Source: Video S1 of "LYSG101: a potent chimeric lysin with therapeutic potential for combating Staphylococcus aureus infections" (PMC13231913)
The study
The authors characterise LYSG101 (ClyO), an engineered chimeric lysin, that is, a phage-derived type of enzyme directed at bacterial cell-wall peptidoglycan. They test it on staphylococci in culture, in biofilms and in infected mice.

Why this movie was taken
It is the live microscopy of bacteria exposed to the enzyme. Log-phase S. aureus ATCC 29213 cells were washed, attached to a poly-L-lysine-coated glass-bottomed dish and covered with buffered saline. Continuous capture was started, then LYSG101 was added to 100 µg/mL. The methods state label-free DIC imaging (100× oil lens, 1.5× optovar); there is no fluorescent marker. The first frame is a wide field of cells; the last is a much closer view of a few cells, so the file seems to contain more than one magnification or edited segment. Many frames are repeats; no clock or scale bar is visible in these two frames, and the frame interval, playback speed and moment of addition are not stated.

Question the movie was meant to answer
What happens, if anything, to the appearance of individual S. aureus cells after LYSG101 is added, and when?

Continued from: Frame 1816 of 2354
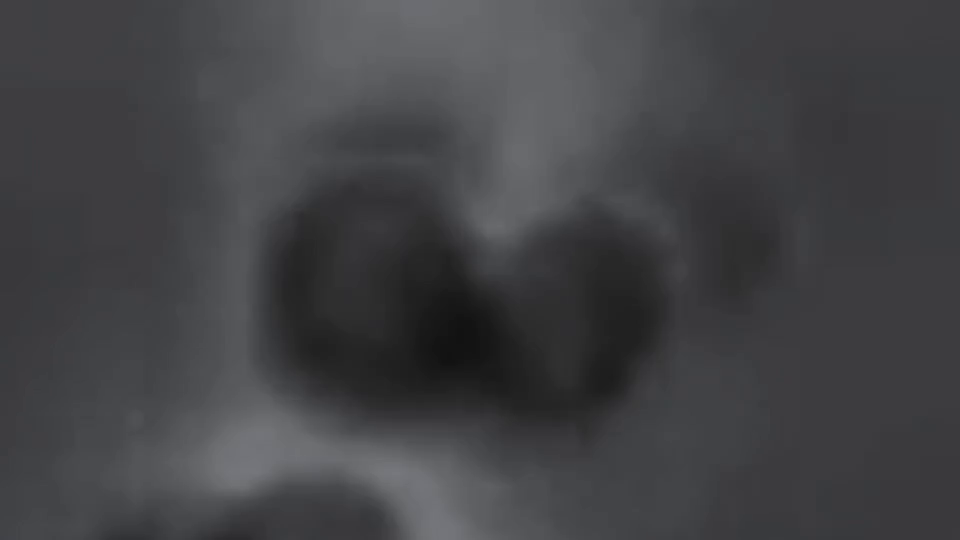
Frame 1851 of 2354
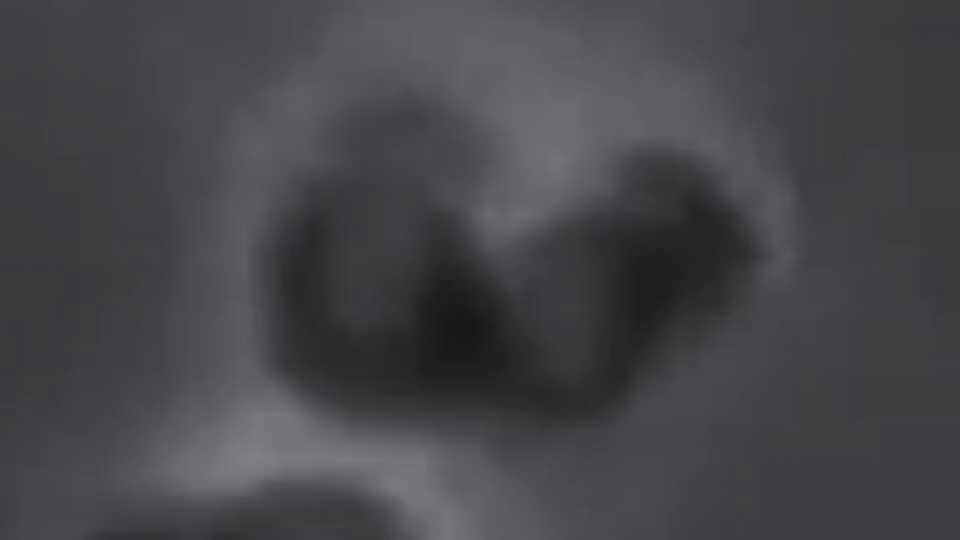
Cytoplasm is probably moving out through the failed wall of the right partner and collecting in its bulge. The faint lobe beyond that cell quickly darkens, the pale gap between them closes, and the two become one continuous dark outline, which then changes little. The cell's inner part stays greyer than the lobe, as expected if dense contents have shifted outward. A free fragment settling against the cell could look similar.

Because the lobe gains density and a firmer edge instead of dispersing, it is more likely contents still held by membrane than open leakage, which my last note left undecided.

The left coccus behaves differently: its cap rounds up and merges with the cell top, where the dark boundary fades, while the interior pales further. Its contents are probably more diluted or partly lost through a wider opening. The dark junction between the daughters persists, so LYSG101 has still not visibly separated them.

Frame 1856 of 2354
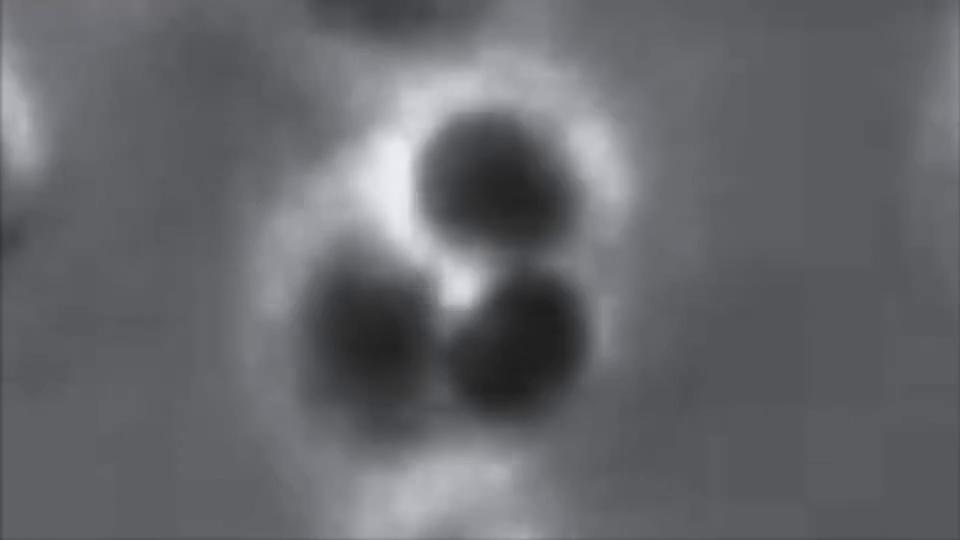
These three cocci still hold their turgor and dense contents behind largely smooth walls. The movie has cut to a fourth enlarged view, so these compact, dark cells with bright halos are not the bulging pair recovering. It replays a trio of the wide field from around frame 225, after LYSG101 was announced and before the wave of deformation.

The cells sit close together in an L-shaped trio rather than a row, with a thin pale gap between the upper cell and the lower right one. *S. aureus* is known to divide in successive, differently oriented planes, and incomplete separation then builds such clusters, so these are probably sisters still joined by wall, although chance contact is possible.

The lower left coccus is softer-edged and drawn out below into a paler margin. That could be a different focal height, a cell beneath it or early yielding. It does not change over these few frames, so it is not evidence of failure. LYSG101 may already be cutting cross-links unseen, and the trio now serves as the shape reference.

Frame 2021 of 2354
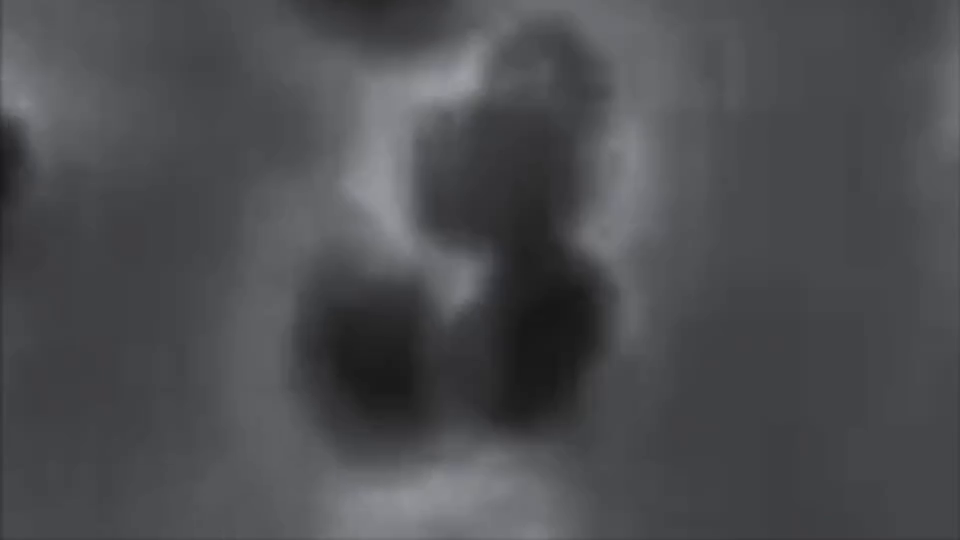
The wall of the top sister fails, after an earlier stretching of the lower right coccus that does not clearly amount to failure. The lower right cell lengthens slowly toward the upper one until the pale gap between them closes, and its inner side turns grey, but its body stays as dense as before and sends out no lobe. Stretching of a weakened wall is possible, yet a tilt or a daughter coming into view could look the same. The top coccus stays round for longer but gradually pales, then late and within a few frames turns grey and pushes a lobe from the side facing away from its sister.

LYSG101 has probably thinned the top cell's wall unseen, until a weak spot yielded to turgor. The lobe has a darker rim around a paler centre, which suggests cytoplasm still held by membrane, although a drifting fragment that stuck there is possible. The cell pales relative to the background, so dimming alone cannot explain it; dilution or leakage fits better.

The lower left coccus stays dark without a lobe, so its soft margin, which I flagged as possible early yielding, was more likely focus. The sisters remain in contact.

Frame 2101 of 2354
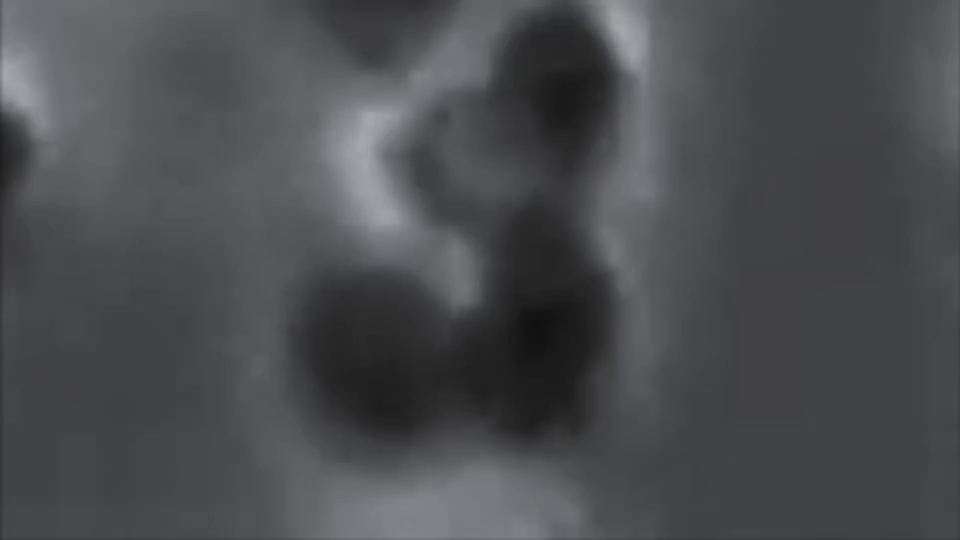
The top sister is probably emptying its cytoplasm into its bulge. The lobe fills first and quickly, turning from a pale-centred ring into a dense, dark body that then extends slightly farther out. Meanwhile the original cell pales more gradually, until little but a greyer rim surrounds a light interior, and its outer side ends up angular rather than round.

These opposite changes in touching compartments argue against dimming or a shared focus shift, and the same pattern appeared in the earlier pair. The likely cause is that LYSG101 opened a local gap in the wall and turgor pushed membrane and contents through it, leaving a slack, partly emptied envelope. Because the lobe gains density and keeps its edge, a membrane probably still encloses it, and a stuck fragment is now less likely.

The lower right coccus stays dense, but its greyed inner side darkens again, so that greying was not lasting loss. The lower left becomes somewhat broader and more evenly grey without a lobe, perhaps from wall stretching or focus.

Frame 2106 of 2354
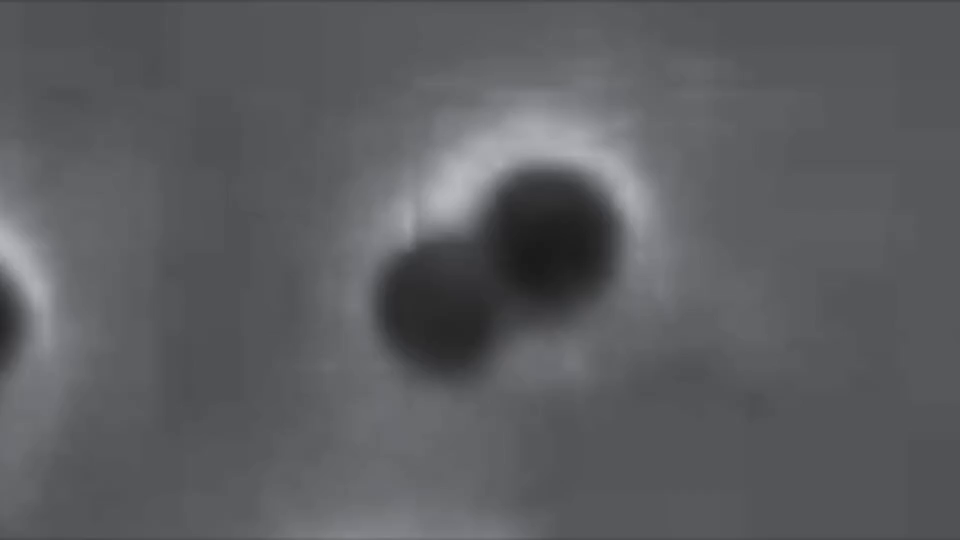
These two joined cocci still hold their turgor and dense contents: both are smooth, round and dark, with a bright halo along their upper side. The movie has cut to a fifth enlarged view, so this is not the emptied sister and its bulge recovering. It replays another pair of the wide field from around frame 225, after LYSG101 was announced and before the population deformed.

The partners meet at a broad waist with a notch on each side, as expected of daughters that have divided but remain linked by wall, although chance contact is possible. The upper right one is slightly larger and darker. That could reflect unequal size, tilt or focal height, and the lower left partner is too evenly dark to suggest lost contents.

Neither cell bulges, stretches or pales in these few frames. LYSG101 may already be cutting cross-links unseen, so this pair is a shape reference for later failure, not a proven untreated control.

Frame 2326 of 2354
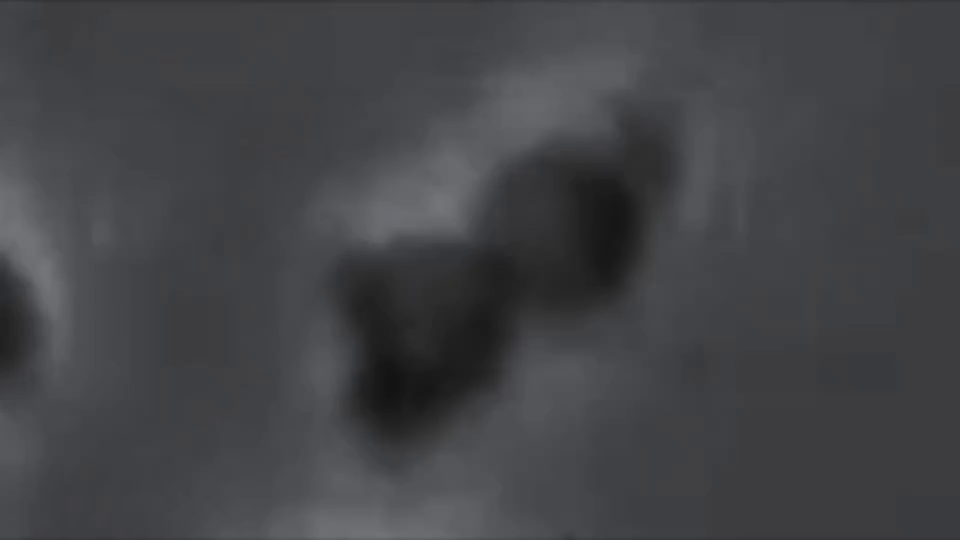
The walls of both partners fail after a long quiet phase, the lower left one first. That coccus broadens slightly until it nearly matches its partner, perhaps as a weakened wall stretches, though focus could contribute. A small corner then forms on its outer upper side while the partner is still round. Soon afterwards it becomes angular, with a dark extension pushed out below, and the upper right coccus pales on its inner side, keeps a dense crescent on the outer side and gains a grey lobe beyond it.

LYSG101 has probably cut cross-links unseen until separate weak spots yielded to turgor. The corner and the extension suggest more than one gap in the same wall. The lobe then darkens and joins the cell more closely, as in the earlier pairs, which fits contents still held by membrane, though a stuck fragment is possible.

The bulges again arise away from the junction, where the daughters stay attached. The partly visible neighbour remains dark with its halo, so a shared focus shift is unlikely.

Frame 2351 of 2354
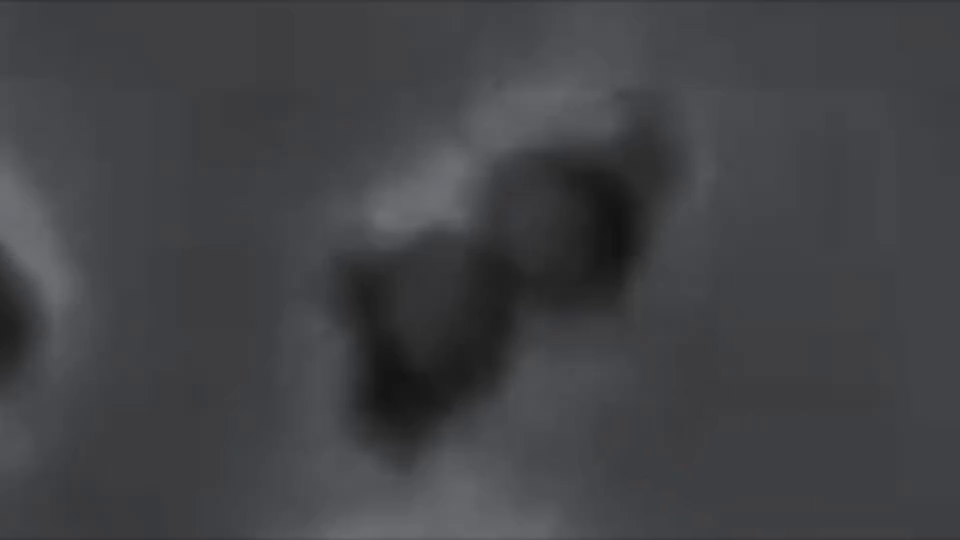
The two joined cocci have almost stopped changing shape, so most of the pressure that pushed out their bulges has probably gone, while some contents may still be thinning or shifting. The lower left cell keeps its corner and lower extension, and its interior pales slightly and gradually until dark material lies mainly along its sides and in the extension. The upper right cell also lightens a little inside, but its dense outer crescent and grey lobe remain. These differences are small and close to flicker, so slow leakage or redistribution is only a tentative reading.

Neither cell bursts or empties into a ghost, and the daughters stay attached. As in the earlier enlarged pairs, rapid local deformation gives way to a plateau. That supports LYSG101 weakening the wall until turgor deforms it, but the movie cannot show bond cutting, membrane sealing or death directly. Without a clock or an untreated control, neither the delay nor causation can be settled here.

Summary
*S. aureus* holds its turgor inside a thick, cross-linked peptidoglycan wall, which LYSG101 is expected to attack from outside. The movie shows no clock, so times are frame numbers. Cocci were round, dense and often paired at frame 1. A caption announced enzyme at about frame 140. Uneven flicker and darkening between about frames 105 and 180, then a blank bright moment, suggest the light path was blocked during addition. Most cells still looked intact at frame 481, though their outlines had broadened by about 15%, which focus could explain. Cocci then became greyer, lumpy or angular. Half of the cells and clusters were midway by about frame 641, and nine-tenths passed that point between about 527 and 746. After about frame 776 most held a plateau.

Five enlarged views (frames 1127–2351) replay cells of the same field at about twice the speed, starting near wide-field frame 401 for the first and 225 for the others. In most failing cells dark density drops in a sudden step, within about ten playback frames for the sharpest, and a lobe appears at or soon after it. The likely mechanism is unseen bond cutting, local wall failure, extrusion driven by turgor, then pressure loss. I saw no widespread empty ghosts or clean separation of daughters.

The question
The movie answers partly. What happens is fairly clear: after the caption, most cocci lose their smooth round outline, many pale, and many form bulges. Frames 1 and 1071 show this for the population. Enlarged sequences 1129–1286, 1291–1586, 1606–1851, 1856–2101 and 2106–2351 show it in individual cells, where neighbouring cells changing differently argue against focus alone.

When is answered in frames only: after the caption and a delay, mostly between frames 527 and 746, and unevenly between cells. The first clear lobes in the last four replays fall at wide-field frames of about 545–650. The real delay is unknown because frame interval and clock are missing and a splice at the blank moment cannot be excluded. This movie has no untreated control. In the companion Video S2, a suspension given LYSG101 clears until a grid shows through it, while the control stays turbid over the same clock reading of 0 to 30. That supports the enzyme as the cause, but in a different setting. Death is not shown.

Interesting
1. Contents seem to move into bulges in a sudden step. Cores paled abruptly (frames 1225–1233, 1497–1505, 2269–2277), and lobes darkened while the parent coccus paled (1816–1851, 2021–2101), suggesting that membrane-enclosed cytoplasm squeezes through a wall gap. Theory for Gram-positive cells puts the critical hole at 15–24 nm (PMC3565739), far too small to see here. Moderately sure; stuck fragments could mimic some lobes. Test with cytoplasmic GFP, a membrane dye, a wall label and propidium iodide, and ask whether sucrose in the buffer slows extrusion.

2. Clear bulges often arose away from the junction between daughters, which stayed attached (frames 1586, 1851, 2326). In a mechanical model of *S. aureus*, a finished septum lowers wall stress at the equator to about half that at the poles (PMC12607732), so peripheral wall may yield first; a thicker or less accessible junction is another possibility. Low to moderate confidence, from few selected cells. Test by mapping bulges against labelled septa and tagged LYSG101, with electron microscopy.

3. Joined sisters failed at different times, although they probably met similar enzyme. In the first pair the left cell paled at about wide-field frame 600 and its partner about 50 frames later; in the last pair the corner came at about 497 and the partner's lobe at about 561. Wall age, septum stage or enzyme binding may set the delay. Fairly sure of the asynchrony, unsure of its cause. Test by timing failure in many cells with wall-age labels and tagged enzyme under controlled flow.

